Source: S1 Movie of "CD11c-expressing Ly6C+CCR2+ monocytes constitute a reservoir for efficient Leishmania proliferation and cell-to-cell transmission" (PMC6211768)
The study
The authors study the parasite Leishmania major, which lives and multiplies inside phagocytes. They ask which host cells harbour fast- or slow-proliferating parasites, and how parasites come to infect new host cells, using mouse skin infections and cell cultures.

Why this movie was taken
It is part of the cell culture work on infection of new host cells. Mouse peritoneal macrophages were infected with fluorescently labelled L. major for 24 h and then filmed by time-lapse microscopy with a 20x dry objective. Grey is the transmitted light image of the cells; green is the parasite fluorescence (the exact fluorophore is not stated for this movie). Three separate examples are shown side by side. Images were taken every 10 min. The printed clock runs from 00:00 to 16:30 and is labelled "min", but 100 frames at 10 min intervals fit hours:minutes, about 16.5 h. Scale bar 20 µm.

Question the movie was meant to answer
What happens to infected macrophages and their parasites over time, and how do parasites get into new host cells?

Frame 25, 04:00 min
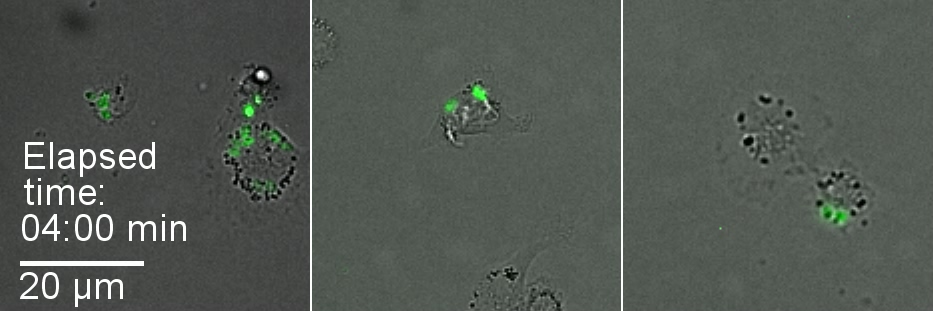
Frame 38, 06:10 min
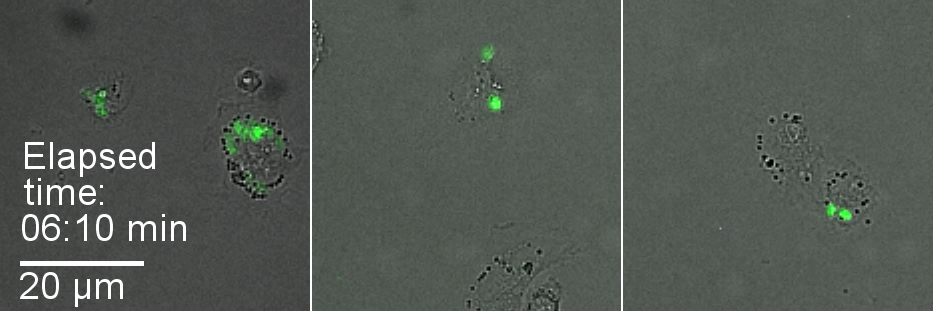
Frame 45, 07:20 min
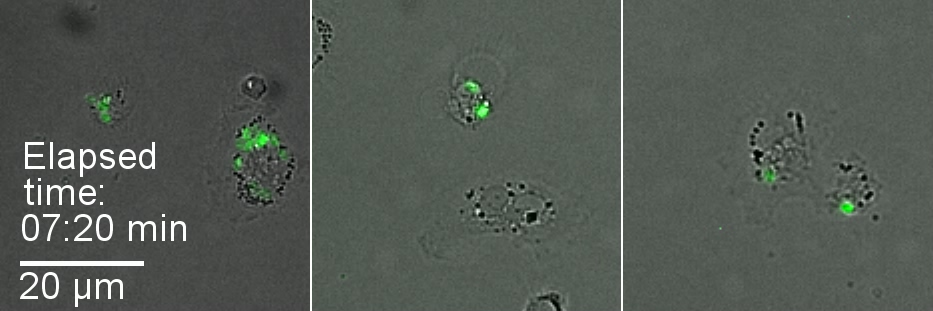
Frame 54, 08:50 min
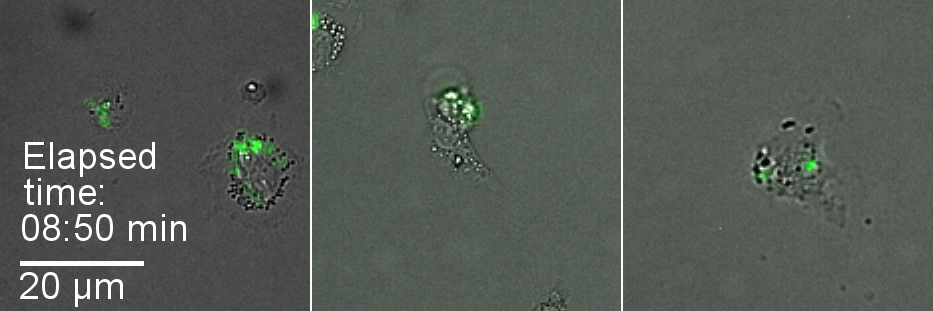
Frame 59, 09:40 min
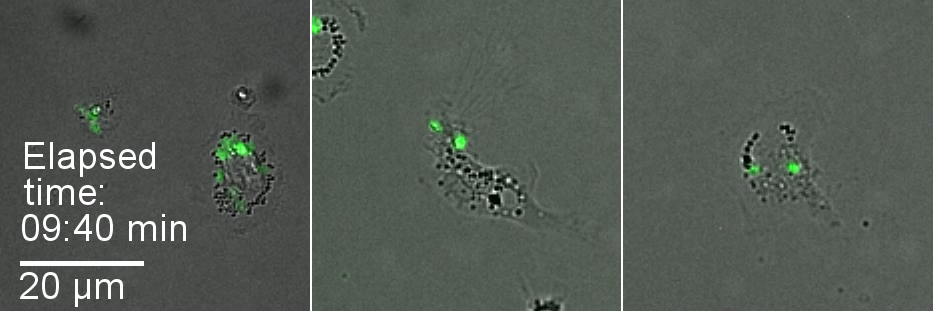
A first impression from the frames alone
Stepwise parasite transfer from a donor without visible signs of death. Seen: between 06:20 and 06:40 one of the donor's two parasites moves through the contact into the neighbour. The cells then separate, each with one parasite, joined for a time by a thin strand. A bridge forms by 08:10, and by 08:50 both parasites are in one body. The donor does not bleb, balloon or become coarsely granular as the two dying hosts do. Inference: a bite-like transfer from a living donor followed by fusion or whole-cell uptake would fit. Quiet early apoptosis is not excluded.

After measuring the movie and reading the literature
"Living" parasite donor had stopped moving hours earlier
In one filmed example, a macrophage that seems to hand one Leishmania parasite to its neighbour while alive had shrunk inside a faint balloon-like outline, and visible movement inside it had nearly stopped, about five hours earlier, so it was probably already dead, although no death dye was used.

No death dye or nuclear label was used, so what follows about death is inference from one cell, 1 of 3 examples in S1 Movie.

A macrophage carrying two Leishmania parasites sits beside an uninfected neighbour. The reader's sequence is real: between 06:20 and 06:30 one parasite appears in the neighbour, and the fluorescence splits with little loss, about 29,000 units becoming 9,034 plus 18,008. The cells separate, are briefly linked by a strand, touch again from 08:10, and by 08:40-08:50 both parasites and the donor's dark droplets lie in one body.

The claim that the donor shows no sign of death does not hold, because a sign comes five hours earlier. Until about 00:50 the donor has a spread lamella and rearranging droplets. At 01:00-01:30 it is a shrunken core inside a faint, smooth, wide outline, like the balloons of the dying host in example 2. From then its inside nearly stops moving. The frame-to-frame match of the droplets rises from a median of 0.46 to 0.97, dips to 0.56 during close contact, then returns to 0.97. Three of three moving comparators stay near 0.35-0.57, and the example 2 host rises to 0.89 when it visibly dies. Blur, focus and repeated frames do not explain it.

Some results weigh the other way. The pattern drifts slowly over hours (0.68 between frames 10 and 38). A static infected clump in example 1, of unknown state, is just as still (0.93-0.96), so stillness alone does not prove death. A cruder run scored the example 1 corpse at only 0.58, and I did not re-measure it. The outline is visible in only about four frames.

The simplest account remains death with swelling near 01:00, then removal of one parasite and, two hours later, of the rest. Cessation of movement with swelling is an established sign of lytic macrophage death. A living-donor bite is less likely: in the bacterial precedent both partners typically stay motile. Fusion is not excluded.

The paper plots exactly this event. Figure 6A, row 3, goes from live and motile (05:30) to transferred (06:30) to phagocytosed (08:40), with no blebbing stage, and Figure 6C has a "no blebbing" group. The finding is thus already in the source. The pixels add a likely correction to that one row, in line with the authors' conclusion that parasites mainly pass from dying cells. Whether other non-blebbing events are similar was not examined. S2 Movie cannot test it.

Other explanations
1. Living donor, bite-like transfer. For: one parasite taken, cells separate, no violent blebbing. Against: near-arrest for 5 h before and again after; in PMC4786427 both cells were typically motile afterwards. About 0.1.
2. Living but quiescent macrophage. For: attachment, no fragmentation, a still clump of unknown state in example 1. Against: abrupt onset with the outline; 3 of 3 moving comparators far lower. About 0.1. Overlaps rival 1.
3. Fusion rather than whole-cell uptake at 08:10-08:50. For: no donor outline or clear phagosome afterwards; droplets seem to disperse. Against: a dead cell would not be expected to fuse; the donor site empties within about 20 min. Nuclei unresolved. About 0.1.
4. Quiet early apoptosis, the reader's own caveat. Ordinary uptake of a dying cell would follow either way. The wide smooth outline and lack of fragmentation argue against the classic form but do not exclude it. About 0.15, a subset of the dead-donor account.
5. Artefact. Repeated frames and focus excluded for the arrest; transfer supported by near-conserved fluorescence. Below 0.02.

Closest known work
Nearest: PMC6211768 (source, opened): the same event plotted, with the donor marked live before transfer. What is left as new is only a revised state for this one donor.
PMC10443809 (passages opened): L. major transfer with uptake of host material and more host death; says necroptosis and pyroptosis cannot be excluded. No ballooned, still body taken in two steps in the passages read.
PMC4626090 (passages opened): cites Real 2014 (PMC4353215, tried, not openable), L. amazonensis transfer from hosts near apoptosis.
PMC4786427 (passages opened): bacterial transfer by trogocytosis, both cells typically motile afterwards, unlike here.
PMC5682879 and PMC6294780, passages opened: macrophage death with cessation of movement and swelling, and balloon-like protrusions; no parasite transfer.
PMC13716562 (passages opened): lytic death of L. infantum-infected macrophages; spread suggested, not tested.
Rosazza 2020 (amastigotes exposed during pyroptosis): known only from the reference list; search did not find it.

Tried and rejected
Living-donor trogocytosis: disfavoured, not excluded, by the arrest measurement. Focus as cause of the arrest: blur-matched tests. Repeated frames: noise differs. Ring texture as a lamella measure: contaminated by the neighbour. Fixed-window correlation: gave 0.58 for the example 1 corpse, against my reading; replaced by tracked windows, but that corpse was not re-measured. Foreground area as a fusion test: unreliable while cells touch. Matching the event to a Fig 6B bar: failed.

